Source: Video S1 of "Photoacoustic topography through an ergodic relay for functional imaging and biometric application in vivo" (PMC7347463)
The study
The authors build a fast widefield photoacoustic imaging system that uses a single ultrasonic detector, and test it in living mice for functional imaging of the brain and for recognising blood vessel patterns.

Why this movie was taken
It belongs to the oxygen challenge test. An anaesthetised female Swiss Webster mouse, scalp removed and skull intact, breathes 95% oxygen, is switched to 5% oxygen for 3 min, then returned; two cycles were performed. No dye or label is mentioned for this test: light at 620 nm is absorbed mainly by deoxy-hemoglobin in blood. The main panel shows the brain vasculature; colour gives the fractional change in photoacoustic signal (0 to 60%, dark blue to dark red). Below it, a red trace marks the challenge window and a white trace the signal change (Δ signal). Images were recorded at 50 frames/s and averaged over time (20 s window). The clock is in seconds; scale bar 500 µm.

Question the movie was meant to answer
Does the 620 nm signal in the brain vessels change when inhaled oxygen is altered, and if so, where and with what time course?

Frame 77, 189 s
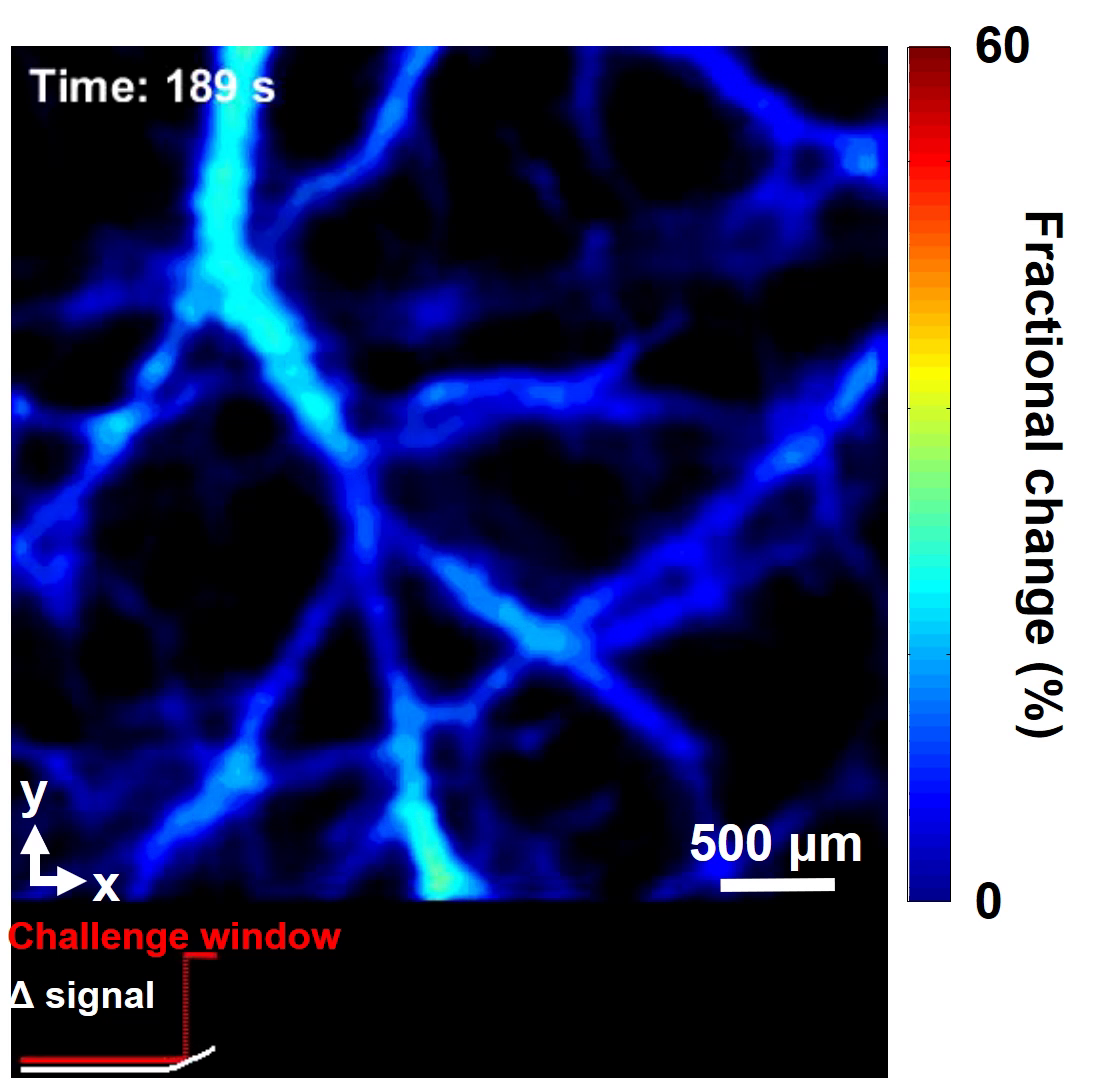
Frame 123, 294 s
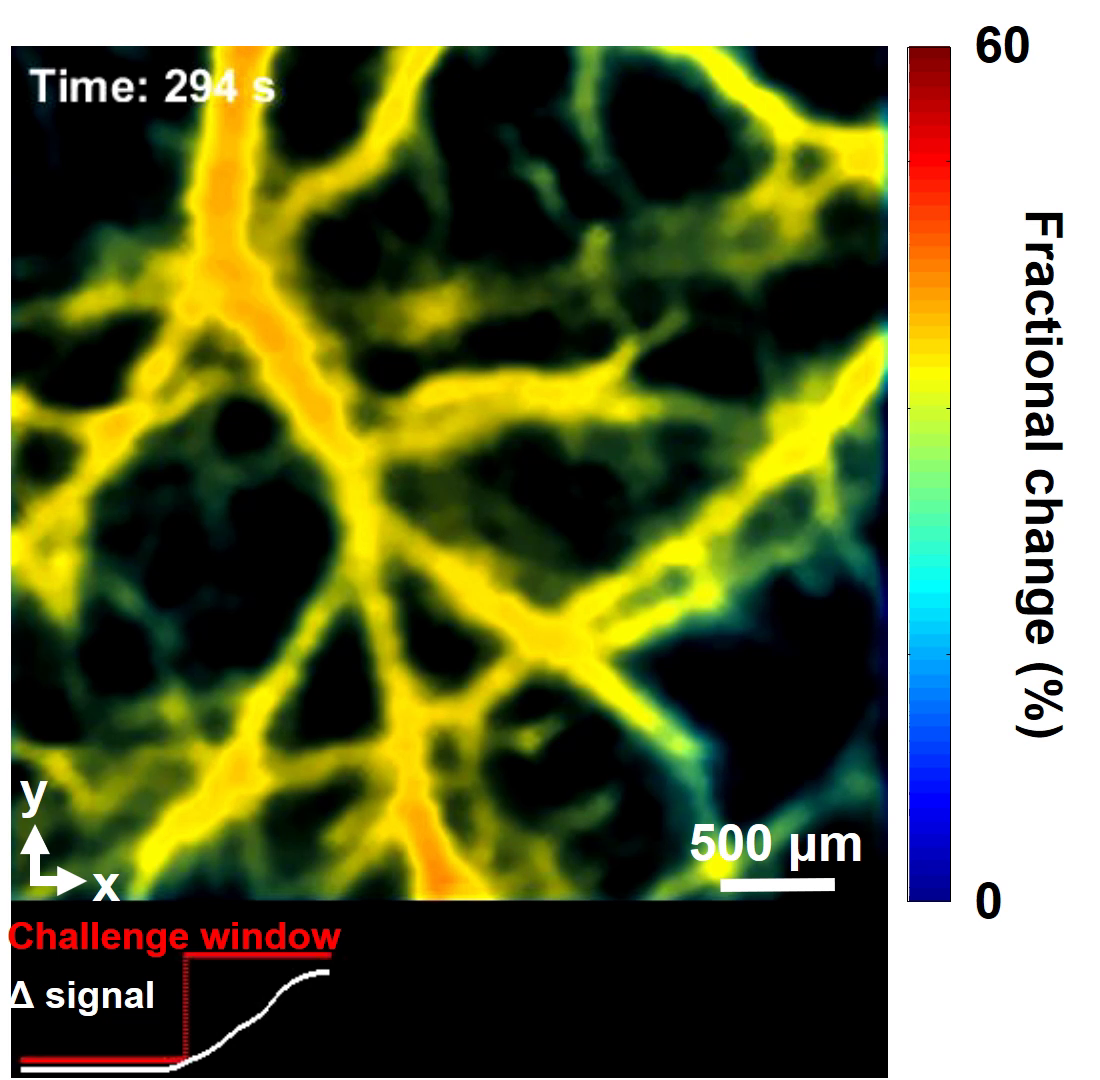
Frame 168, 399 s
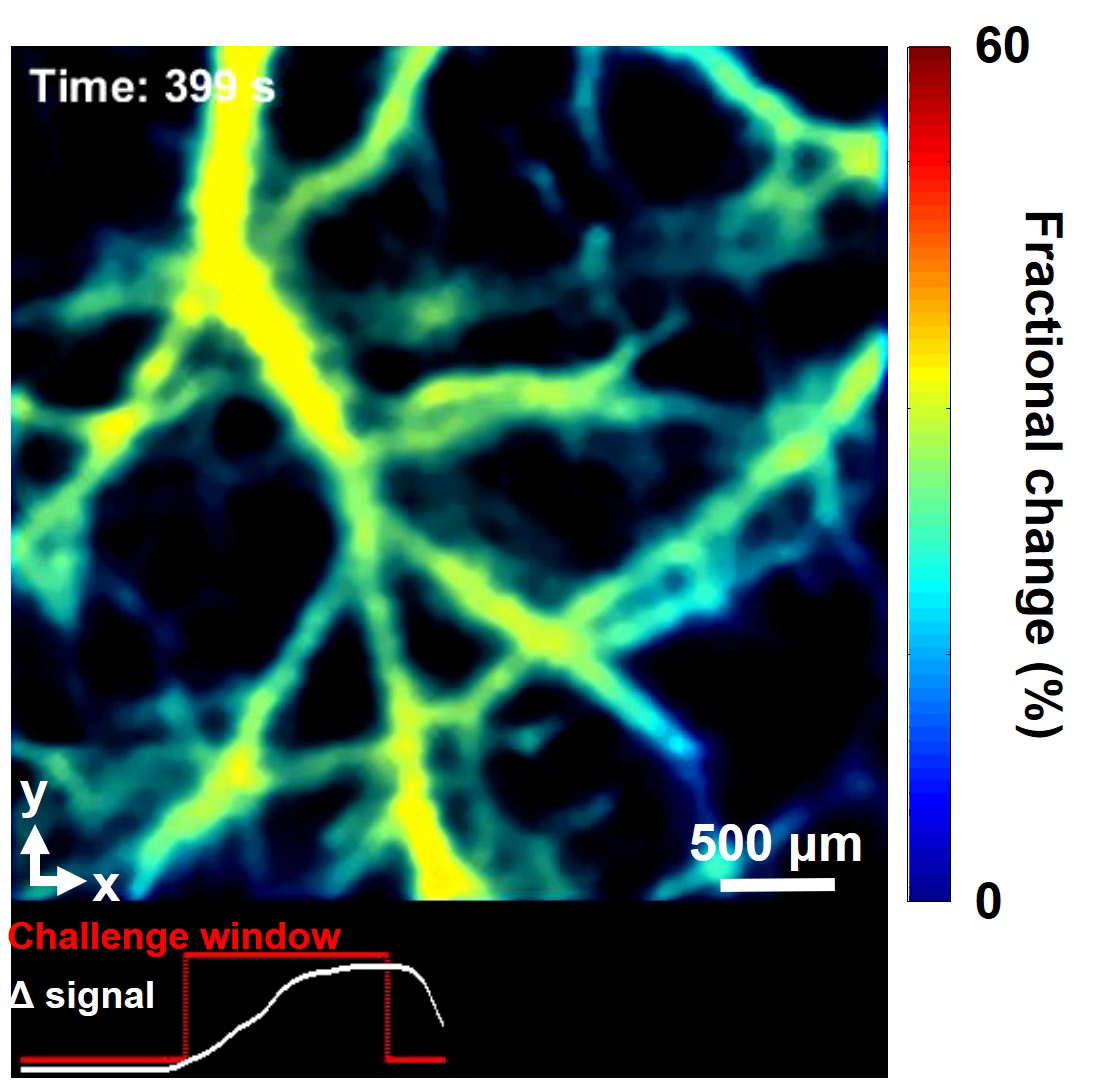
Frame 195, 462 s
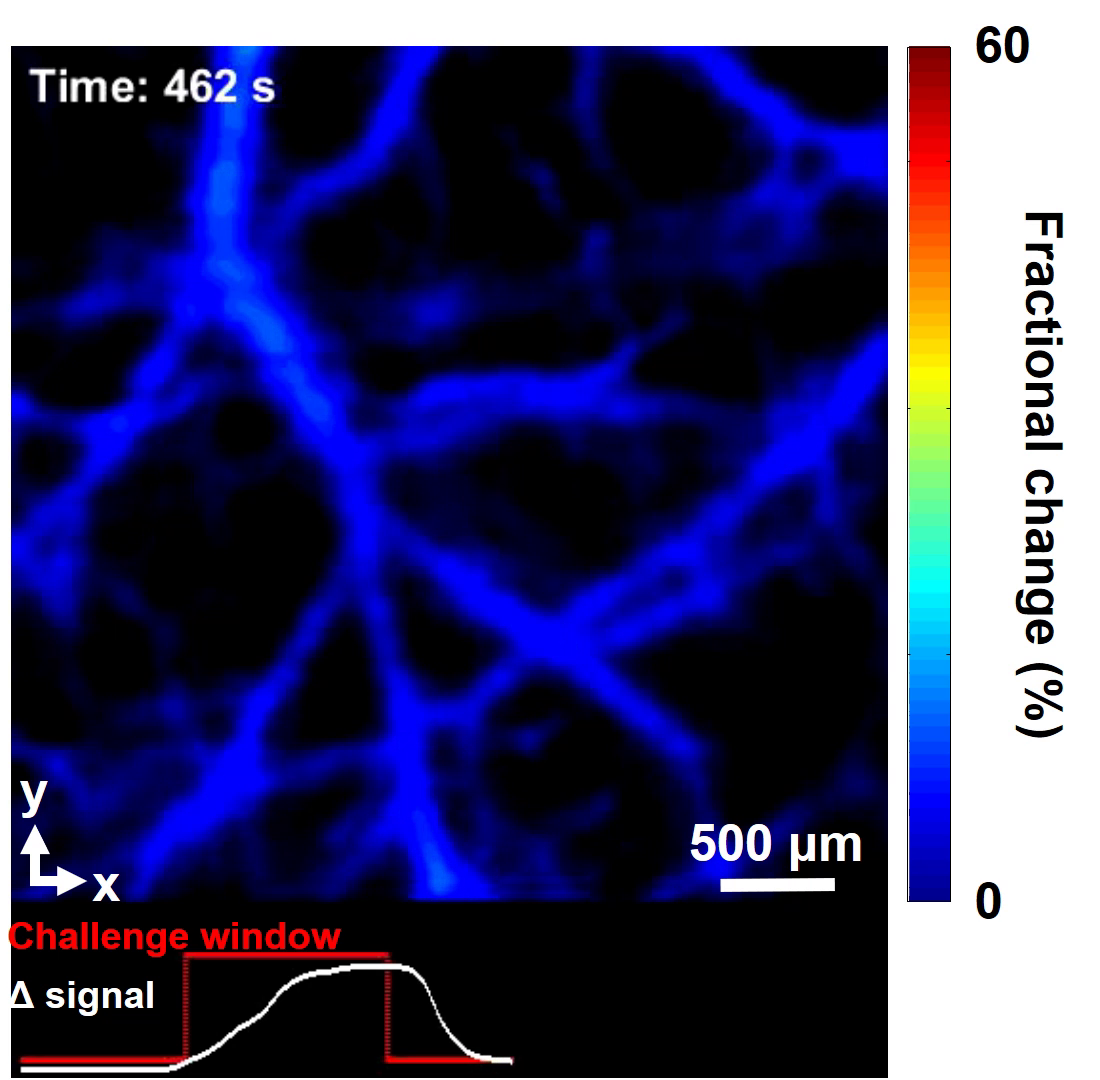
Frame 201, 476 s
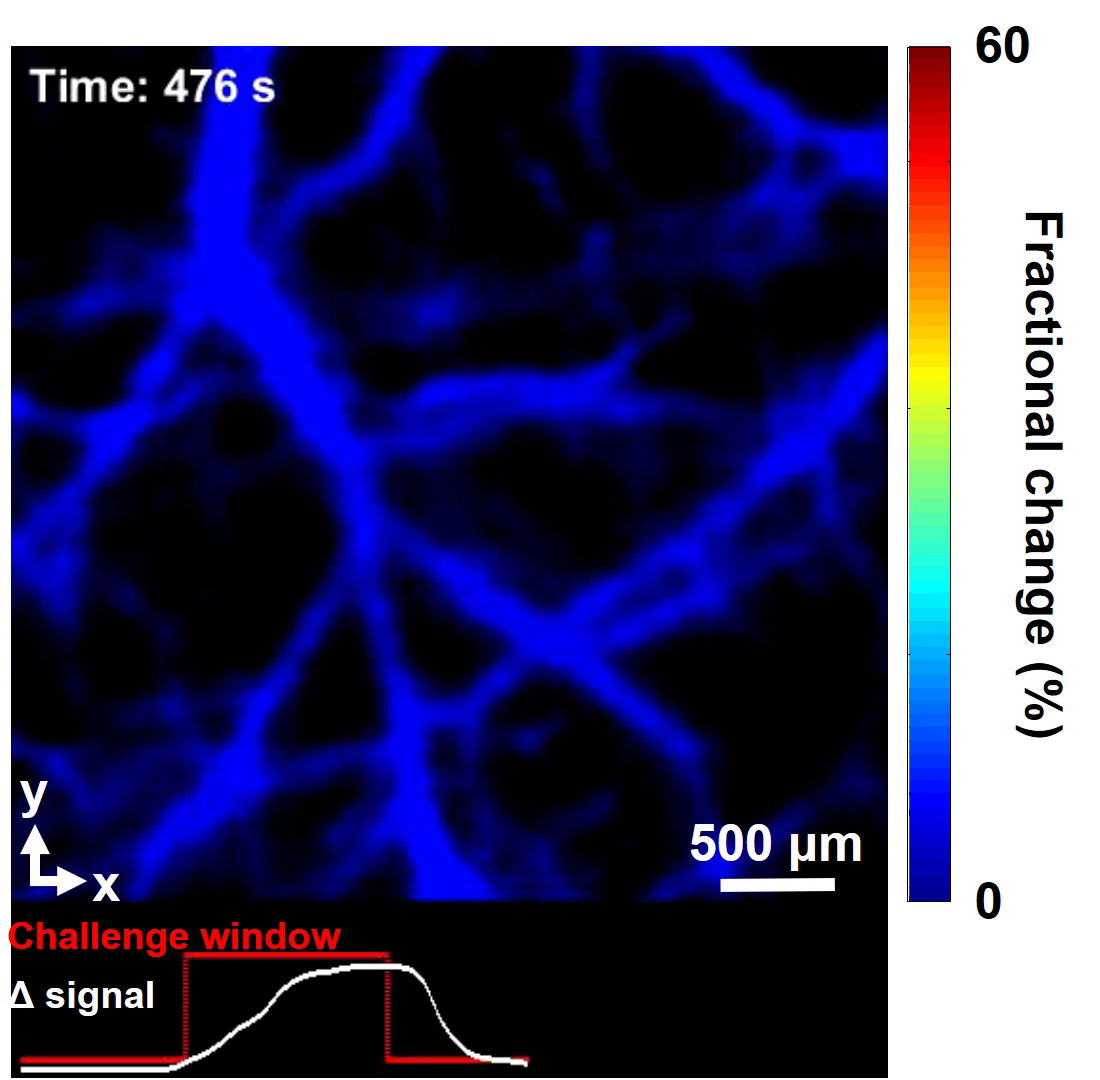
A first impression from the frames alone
No vessel shows the much larger rise expected of an artery. Seen: at both plateaus the main vessels lie in a narrow band, about 37-45% above baseline, and none stands far above it. Established knowledge: at 620 nm deoxy-hemoglobin absorbs several times more than oxy-hemoglobin, so an artery starting nearly saturated should gain far more, in fractional terms, than a vein that already holds deoxy-hemoglobin. Inference: the visible network may be almost all venous, with oxygenated arteries too weak to enter the vessel outline, or tissue background, blur or normalisation may compress the changes.

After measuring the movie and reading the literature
Arteries and veins look alike in low oxygen
In low oxygen no brain vessel in the movie rises far above the rest, and the seven places we matched to the paper's artery-like regions rise no more than veins, but the colour is so tied to local signal strength that the movie cannot show whether arteries and veins really respond alike.

The test that would settle this, raw 620 nm traces from a known artery and a known vein, cannot be run from the movie. What follows rests on decoded colours from one animal.

When a mouse breathes little oxygen, its blood gives up oxygen and absorbs more 620 nm light. An artery starts almost fully oxygenated, so the first reader expected it to show a much larger fractional rise than a vein, and saw none that did.

The observation holds. The 10 vein-like sites plateau at 37-43% in both challenges, and no outlined pixel exceeds 46.8% on a scale that runs to 60%. Colour saturation is not the reason.

The explanation is only partly right. The paper's two-wavelength map of the same field (Fig. 3(c)) shows that most large vessels are vein-like and many arteries dim. But one artery, along the middle of the field, is bright in the movie. It reads 38.5-39.2%, against 38.5% in the vein beside it. All 7 artery-like sites lie below the vein median at both plateaus, and none shows an excess over pixels of equal brightness of more than a point. Absent arteries cannot be the whole answer.

The expectation was also too strong. From Fig. 3(b) and the paper's 7:1 absorption ratio, arteries should rise about 46% and veins about 30%: one and a half times, not several times. Saturations from another study would predict nearly equal rises (my arithmetic).

Even the modest lead is missing, and the movie shows why it should not be trusted on this point. The change correlates with outline brightness (Spearman 0.79). In 13 of 13 vessel sites cut across, the core reads higher than both edges in every time window. In the main vein the edge shows less than a third of the core's change mid-rise but four fifths at plateau. Simple mixing with unchanging background would keep that ratio fixed, and a delay is excluded because edges rise later but fall earlier. For a given level of the main vein, each of the other 16 sites returns to within 4.1 points in both rises and both falls.

That dependence is seen; its cause is not. Regularised reconstruction, blur, a common baseline or display processing are candidates, and the Methods do not state the denominator. Against this reading, the main vein stays 3-4 points above pixels of equal displayed brightness, and Fig. 3(a) plateaus at 46-49%, higher than any site measured here.

The paper reports artery and vein saturation, but not the 620 nm change by vessel type. The first reader's own alternative, compression by background, blur or normalisation, is the best supported. A real equality of arteries and veins remains possible but unlikely.

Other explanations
1. The network is almost all venous and arteries are too weak to enter the outline. About 0.4 as a contributing fact, 0.1 as the full explanation. For: Fig. 3(c) shows most large vessels vein-like and many arteries dim; 5 of my 7 artery-like sites are dim or short. Against: 1 of 7, the mid-field artery, is bright (V 253) and still reads like the adjacent vein. 2. Arteries and veins truly rise alike. About 0.1-0.12. For: another mouse study's falls, 95 to 80% and 90 to 70%, would give about +69% and +75% at 7:1 (my arithmetic). Against: Fig. 3(b) gives about equal absolute falls, hence a larger arterial fraction. 3. Blur mixes artery and vein. About 0.35 as a contributor: the pair profile is flat at 38-39.5%. Sites away from large veins (blob, loop) do not rise higher either, but they are dimmer. 4. Error in carrying artery positions over from Fig. 3(c). About 0.1: shifts up to 12 px change single sites by several points but never exceed 39.3%. 5. Colour-scale saturation. Rejected. 6. Blood volume change: cannot be tested at one wavelength.

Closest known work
Nearest: PMC7347463 (source, opened): same field, arteries and veins separated by sO2 (Fig. 3), not by 620 nm change. PMC9110749 (opened, passages): ultrafast photoacoustic microscopy, mice switched from 21% to 3% oxygen, arterial sO2 down 70% and venous 85%; same kind of challenge with vessel types separated, but sO2 rather than a single-wavelength fraction. PMC10758391 (opened, passages): photoacoustic fiberscope, about 10% oxygen, arteries 95 to 80%, veins 90 to 70%. PMC7393099 and PMC10098145 (search openings only): related relay and encoder systems. What is left as new is only a caution about reading Video S1: its colour depends on local signal strength and cannot separate vessel types. None of the search openings treats this point.

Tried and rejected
Clipping as the cause of a long stay at yellow (about 37.4%) in the trunk: rejected, since red plus blue stays near the bar's value; the stay itself is unexplained. Timing as a sign of vessel type: rejected, because the artery and its adjacent vein share a half-rise time and differ by 5 s in half-fall. Artery excess hidden by brightness: tested at matched brightness, none found. Movie S2 as a control: no oxygen change. A check's half-times used a wrong frame interval and are replaced by a check. My hand landmark match suggests that the movie's 500 µm bar (112 px) should be nearer 165 px by Fig. 3(c); rough, and without effect on the result. Negative results of decoding below 8% mean nothing, because the decoder has a floor there.

